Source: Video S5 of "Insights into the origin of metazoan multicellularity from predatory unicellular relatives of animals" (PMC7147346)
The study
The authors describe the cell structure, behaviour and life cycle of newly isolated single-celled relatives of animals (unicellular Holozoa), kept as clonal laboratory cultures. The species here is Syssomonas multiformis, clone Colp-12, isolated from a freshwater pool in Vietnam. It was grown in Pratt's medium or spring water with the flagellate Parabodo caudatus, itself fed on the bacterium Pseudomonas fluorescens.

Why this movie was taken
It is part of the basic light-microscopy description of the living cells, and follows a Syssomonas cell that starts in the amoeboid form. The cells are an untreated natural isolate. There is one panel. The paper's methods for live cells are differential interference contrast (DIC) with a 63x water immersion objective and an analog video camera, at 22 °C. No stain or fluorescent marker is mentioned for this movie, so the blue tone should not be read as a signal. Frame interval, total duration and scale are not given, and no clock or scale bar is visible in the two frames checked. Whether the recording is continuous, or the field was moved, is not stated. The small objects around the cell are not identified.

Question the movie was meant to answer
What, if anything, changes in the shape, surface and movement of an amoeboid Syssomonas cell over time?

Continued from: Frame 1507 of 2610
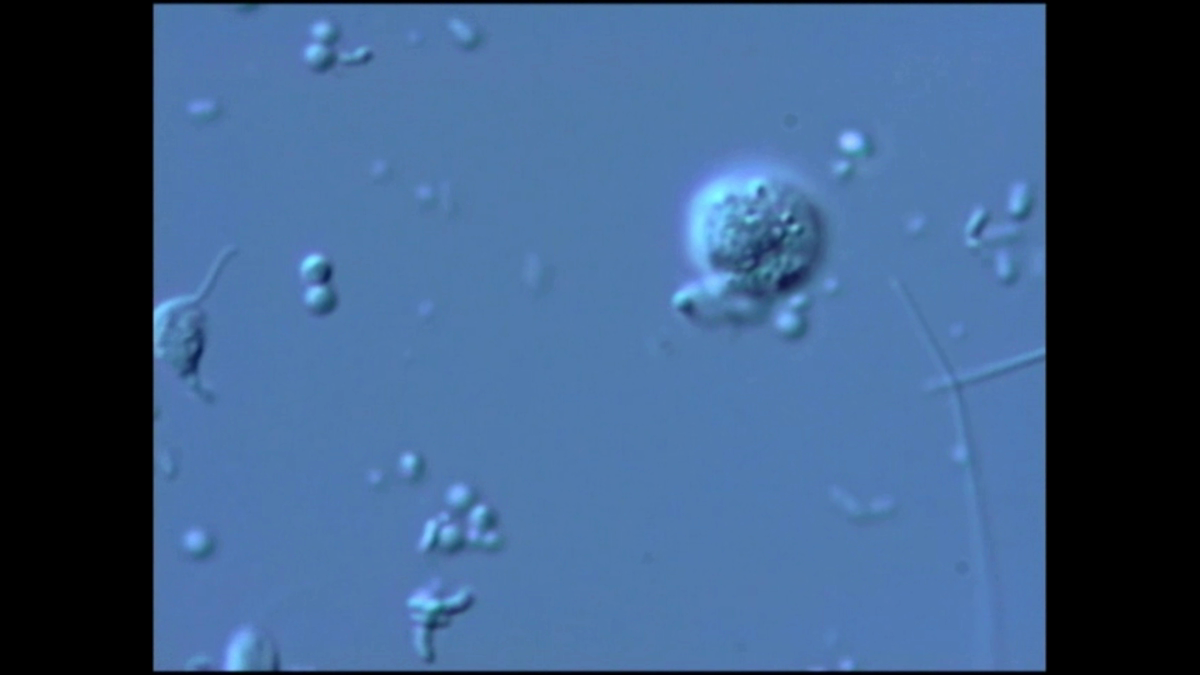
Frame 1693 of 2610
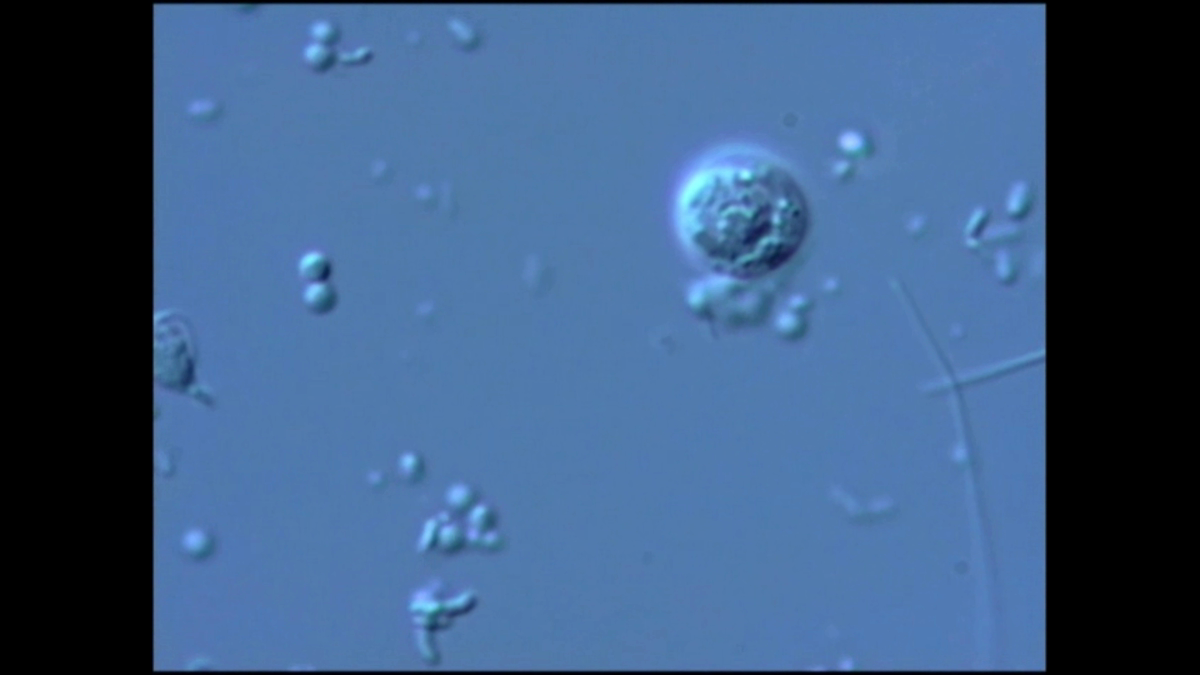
The rounded body is drawing away from its adhesion sheet while the sheet itself contracts. The body first carries its earlier swing on by about 1 µm until roughly frame 1535, then reverses, slowly at first and faster after about frame 1590, and ends displaced from the sheet by about a sixth of its diameter. Their overlap shrinks to a narrow contact, so the cell may be close to detaching or shedding this remnant, though a hidden connection could persist.

The sheet's free end creeps steadily toward the spheres and becomes lumpier, leaving a short thread outside its edge. This looks like local contraction with loosening adhesion and a retraction fibre, so the sheet is not simply the fixed hinge I described earlier. Tension in the tether alone should pull the body inward, so the outward motion probably needs recoil, fluid drag or an unseen flagellum.

A furrowed central mass becomes distinct and a clear crescent widens on the far side; rolling or a height change could explain both. The cell shows no flagellum or cyst wall.

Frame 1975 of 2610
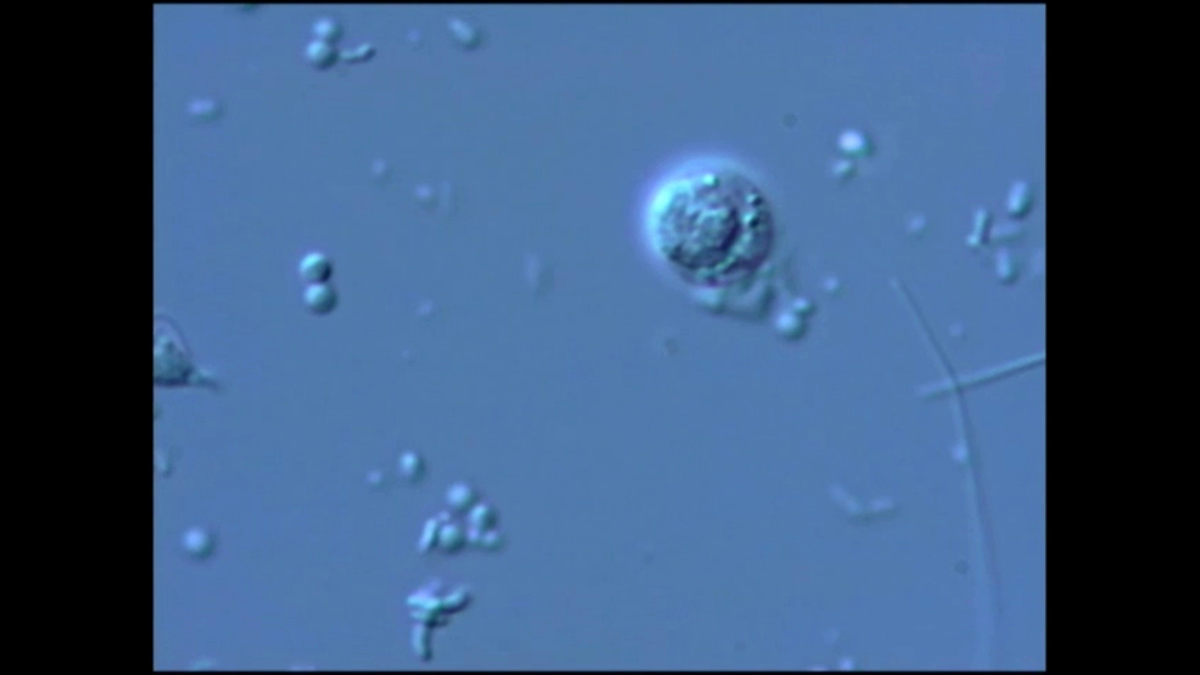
The rounded body stays attached to its adhesion sheet and shifts sideways over it, away from the attached spheres, by about a quarter of its diameter. Most of this shift comes midway through the interval, then it slows. The body again overlaps the sheet broadly, so my suggestion that the cell was close to detaching is not borne out.

The sheet's edge granule creeps the opposite way, toward the spheres and under the body, while the short thread outside it disappears. The sheet is probably still contracting, with its last adhesions there releasing, and it becomes smoother and more compact. Faint strands between the body and the spheres could be new retraction fibres, drawn out as the body leaves that side.

The furrowed central mass and flank granules travel with the body in nearly the same arrangement, indicating little rolling or streaming. Uneven tension on the tether or fluid drag could drive the shift; a flagellate passes at a distance without contact. The cell shows no flagellum or cyst wall.

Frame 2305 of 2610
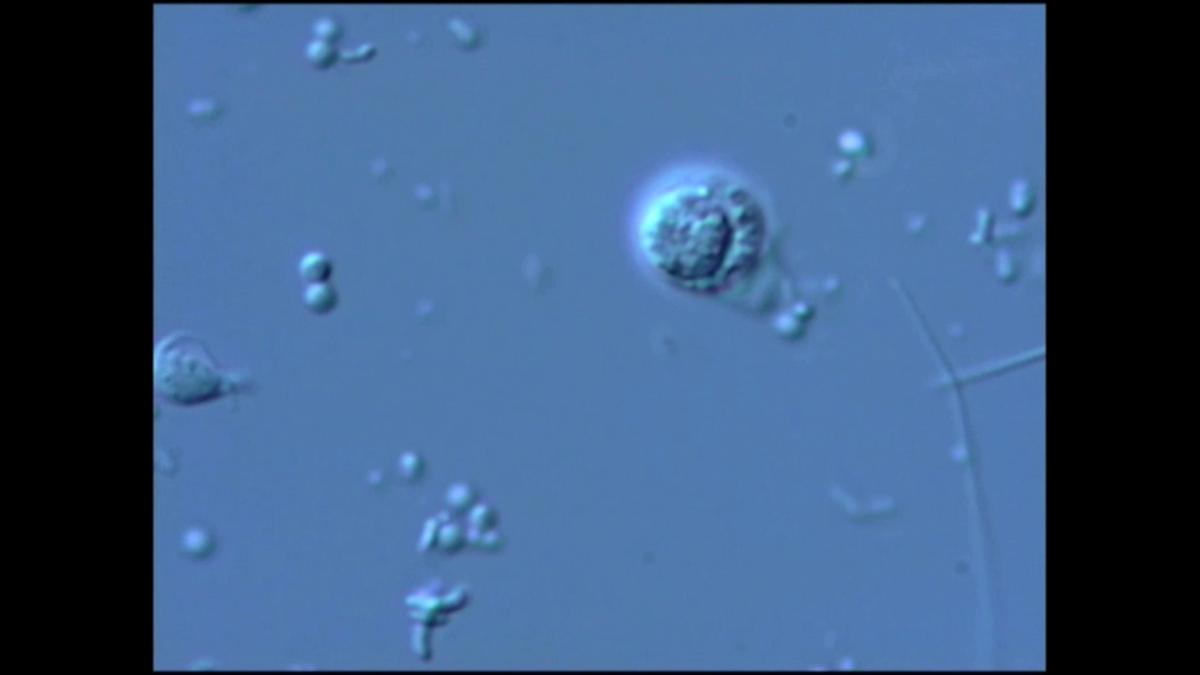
The cell stays tethered while its adhesion sheet is drawn into a narrower, tauter wedge. The body moves only slightly over the sheet's outer lobe, by roughly 1 µm or less than a tenth of its diameter, and has nearly stopped by about frame 2180. The lobe disappears, and the sheet's free margin straightens into a line running from the body's flank to a tip beside the attached spheres. Because the body moves so little, the sheet's own contraction probably accounts for much of this change, although the body also hides part of the sheet. Tension between the contracting cortex and a remaining grip near the spheres would produce this shape. A new pseudopod is less likely, since nothing advances beyond the spheres.

The faint strands persist along the opposite margin, so they may be edges or folds of the same thin sheet rather than new retraction fibres.

The furrow beside the central mass deepens and the flank granules lose their separate outlines, probably through a slight roll or change in height. The nearby flagellate turns and moves fully into view without contact. The tethered cell still shows no clear flagellum or cyst wall.

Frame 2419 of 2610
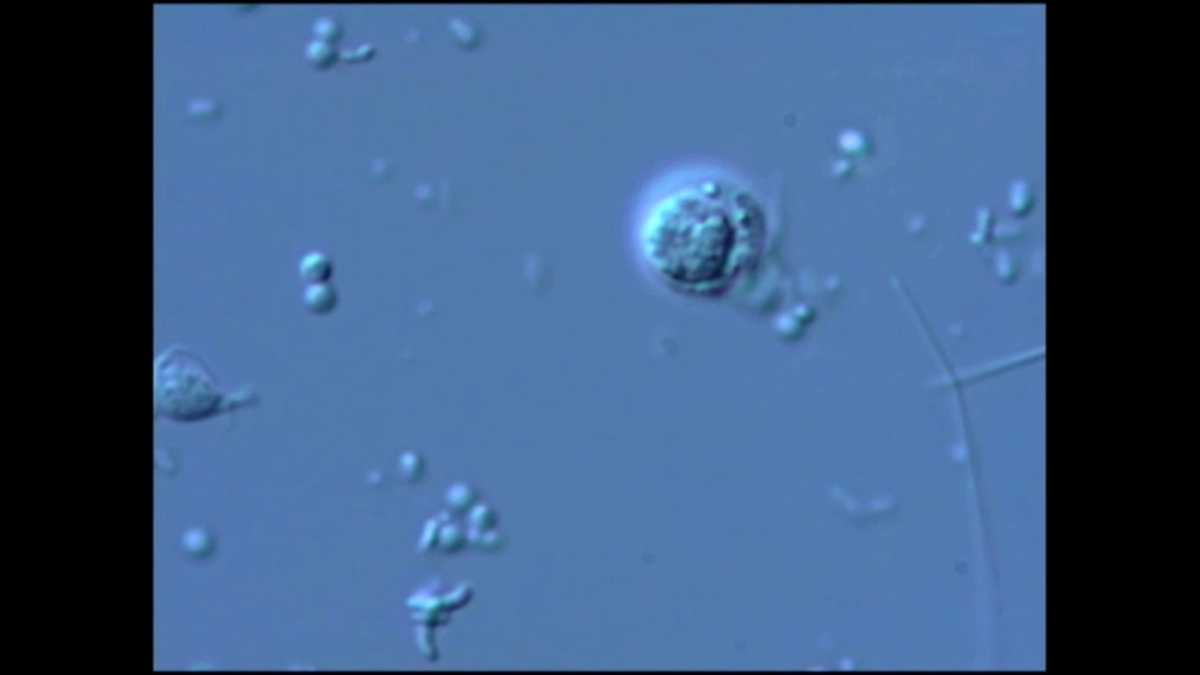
The tethered cell nearly holds its position while its remaining sheet keeps thinning. The straight free margin loses definition and bows slightly inward, leaving a thin, lumpy strip between the body and the spheres. This fits slow cortical tension on a surviving adhesion, although a slight tilt would also soften that edge. The body probably does roll or tilt a little: one rounded, refractile granule becomes distinct in the clear rim and the flank granules regroup, while the furrowed central mass stays put. A very faint line beside the flank above the sheet could be a filopodium, a retraction fibre or a flagellum, and I would not choose yet.

The distant flagellate pivots around its tapered end, probably an attachment. Its flagellum stands out from about frame 2351 to 2376, then lies curved around the body again by 2381. A second fine thread remains beside the tail while that flagellum is extended, so the cell may carry two flagella, as Parabodo does. The extended flagellum is only about 7 µm long, against about 30 µm on a Syssomonas cell in a companion movie, so Parabodo is the likelier identity, though not proven.

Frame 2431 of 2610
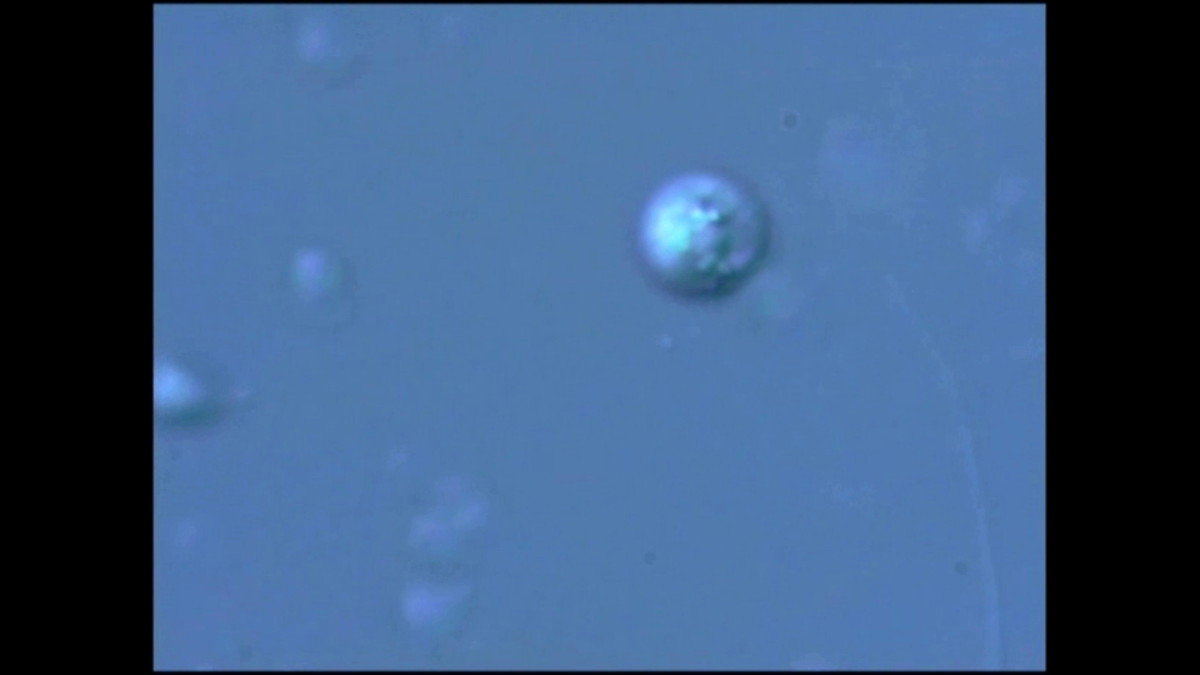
The cell has become a tall, nearly spherical body held up from the glass, and the sheet is only its low, flat foothold. This comes from a change of focus, not from cell movement: the attached spheres, the other particles on the glass and the sheet blur together, while the body keeps its position and shows an almost circular outline with granules resolved at a higher level. High cortical tension with little spreading adhesion would produce that form. The body has not dropped the sheet, which is still faintly visible beside it.

The higher outline fills much of the broad clear crescent seen before, so that crescent was probably in part the overhanging side of the sphere out of focus, and I read it too readily as clear cytoplasm. The central furrow fades with depth, so it cannot be said to have closed.

A speck near the cell sharpens briefly and blurs again, so it probably lies above the glass. The tethered cell shows no flagellum or thick cyst wall at these levels.

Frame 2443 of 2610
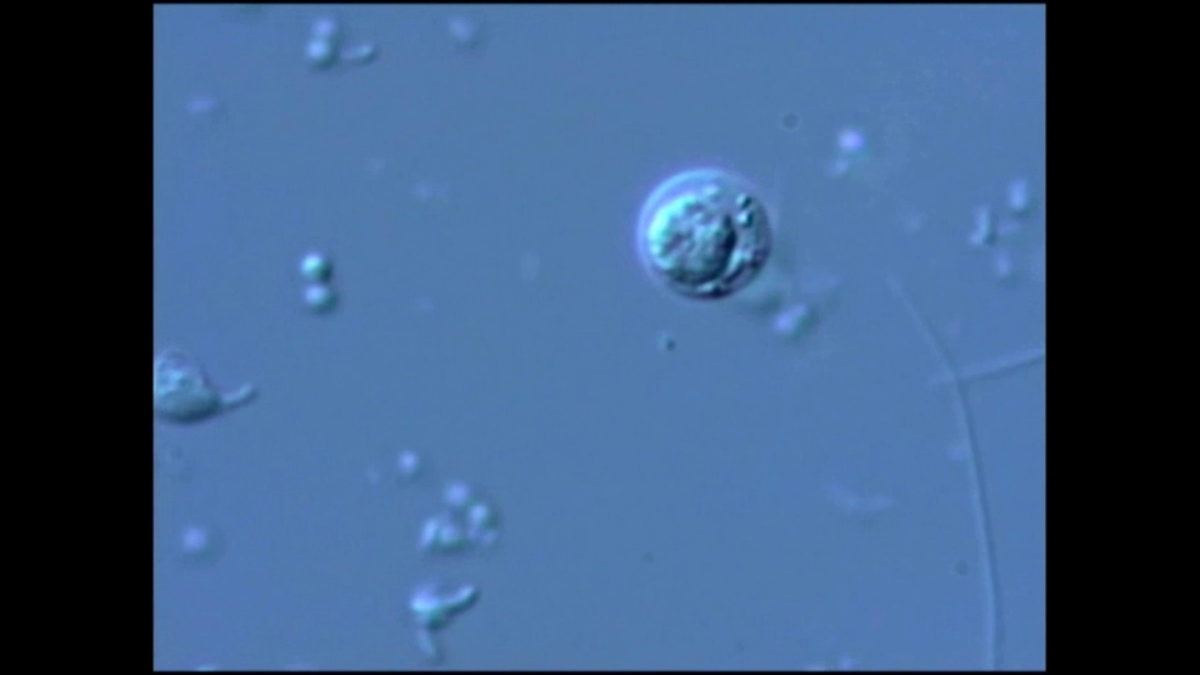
The cell is still a tethered sphere, and its internal layout has survived the focus excursion. Focus drops back between frames 2435 and 2439, so the sudden reappearance of its contents is optical, not a cellular rearrangement. It does not return all the way: the spheres on the glass stay softer than before, so the view now lies slightly above them, probably nearer the cell's widest part. The coarse, rounded mass again sits off-centre, with a dark cleft separating it from a band of flank granules. The furrow therefore had not closed. The outer outline shows no matching indentation, so it gives no evidence of a division cleft; a border between a large food vacuole and the surrounding cytoplasm remains plausible.

A clear crescent lies between the mass and a well-defined, nearly circular edge. Overhang explained only part of the earlier crescent: at this level it may be organelle-poor cytoplasm, although a space beneath a thin envelope cannot be excluded. I see no definite cyst wall.

The thin sheet still joins the body's flank to the attached spheres, so adhesion persists. The cell neither crawls nor shows a clear flagellum.

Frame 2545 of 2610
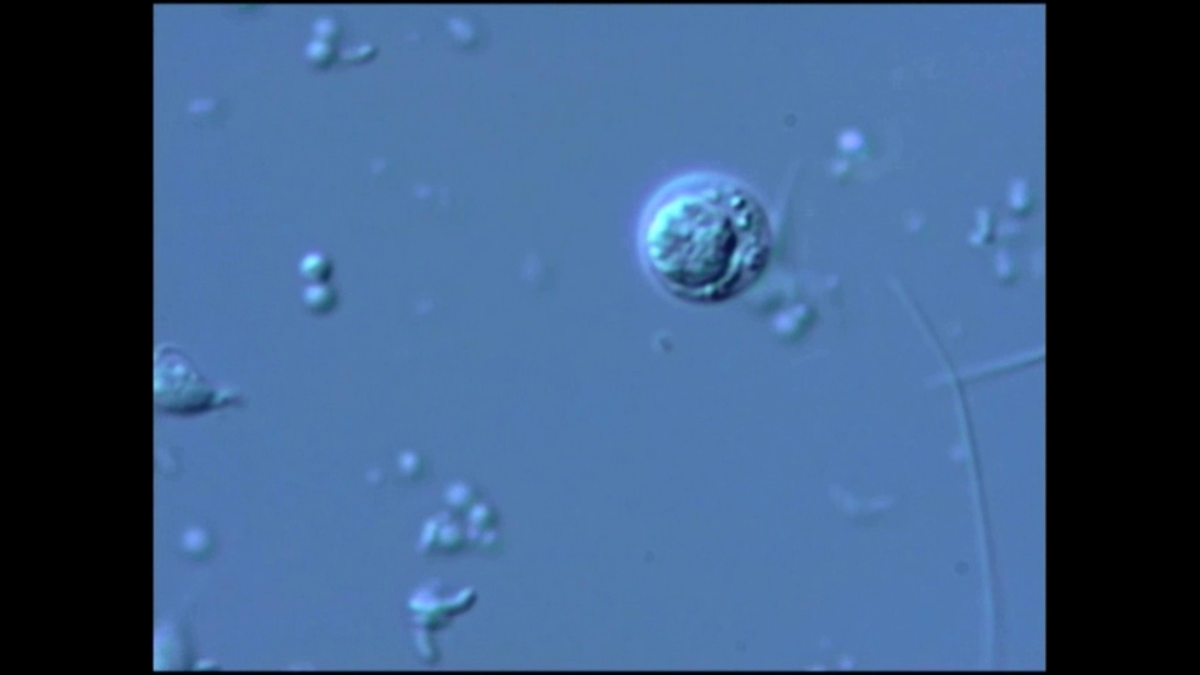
The tethered cell stays rounded and anchored while a fine, straight process beside its flank becomes clearer. The line I noted earlier now runs from near the sheet to a tip beyond the flank, with a faint veil between it and the body. It holds its direction without beating, so a flagellum is less likely. It is probably a retraction fibre or the edge of a thin membrane fold under tension; a filopodium is possible, and a slight focus change may account for its emergence.

The body shifts by only about one-thirtieth of its diameter toward the attached spheres. The coarse mass, cleft and clear crescent persist with slight regrouping of flank granules, so there is no sign of division, discharge or a thick cyst wall.

The distant flagellate again throws its flagellum outward, by frame 2486, and folds it back by about 2506, while its tail becomes less distinct. The tail's nature is unresolved, but the short flagellum still fits Parabodo best. Another cell enters without contact.

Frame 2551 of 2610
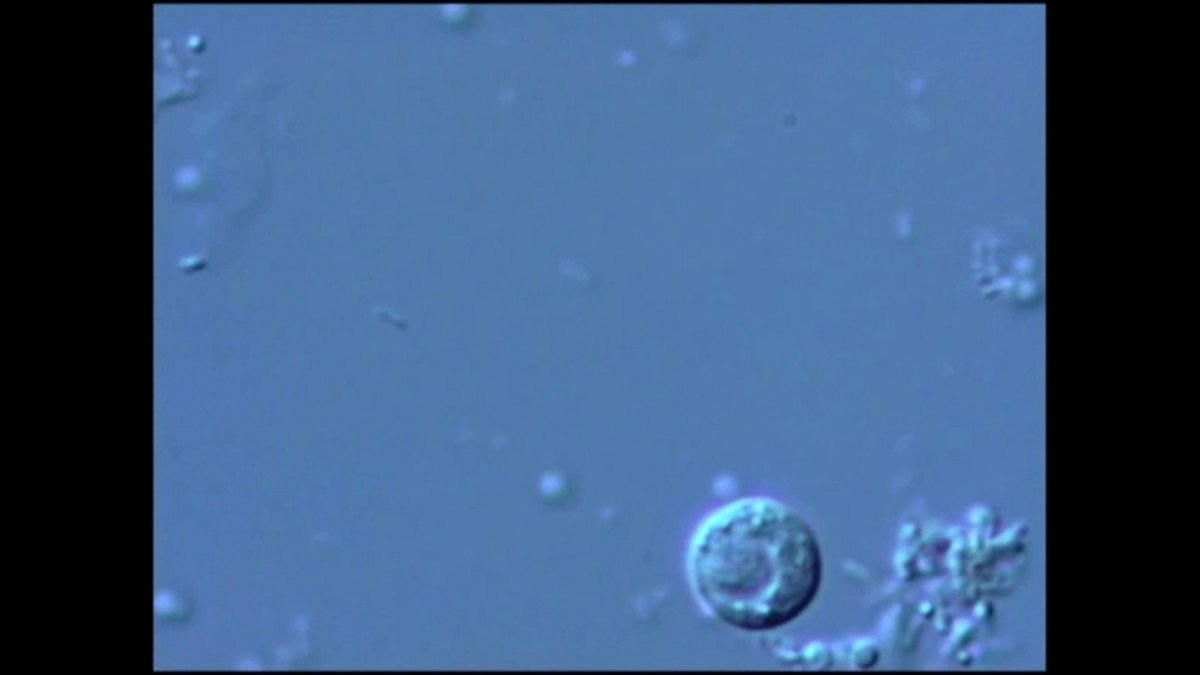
The movie now shows a rounded, unattached-looking cell at a different site, and nothing establishes that it is the cell followed so far. Every particle on the glass is replaced at once between frames 2545 and 2549, so this is a cut or a move of the field. The loss of the tether, sheet and straight process therefore cannot be read as the cell detaching.

This cell has about the same diameter and an almost perfectly circular, sharply defined edge, with granular cytoplasm filling it nearly to the membrane. A large, finely textured inclusion lies off-centre, partly enclosed by a curved band of cytoplasm. A food vacuole is plausible, which would suit a recently fed predator, though a nucleus or another vacuole is possible.

Even cortical tension and little adhesion would give this form. In other work the species makes rounded cysts, so early encystment is a candidate, but I see no distinct thick wall, flagellum or division furrow.

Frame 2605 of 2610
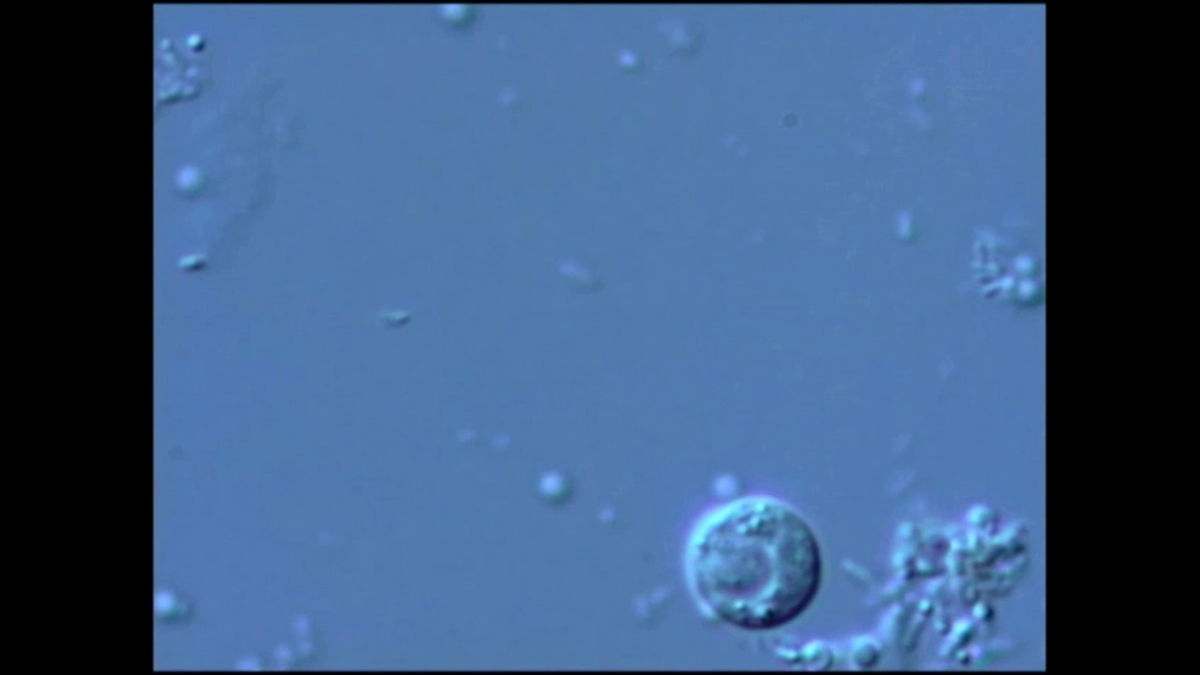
The cell is holding a steady, rounded form: it neither moves nor spreads, and its edge stays nearly circular with no flagellum, pseudopod or furrow. Even cortical tension with weak adhesion still explains this best.

A brief focus change near frame 2587 gives depth information. At another level, probably higher because the particles on the glass blur, the outline is slightly smaller, as expected for a sphere. The large inclusion appears there as a coarse, rounded body over half the cell's width, ringed by clearer cytoplasm. It is therefore globular, and the curved band I described is probably part of a shell around it. Its size and texture favour a food vacuole over a nucleus, without proving it. Its smoother look at the end is probably residual focus difference, not digestion.

A small rod, probably a bacterium, turns in place far from the cell. I see no distinct cyst wall, so encystment remains unproven, as does this cell's identity with the earlier one.

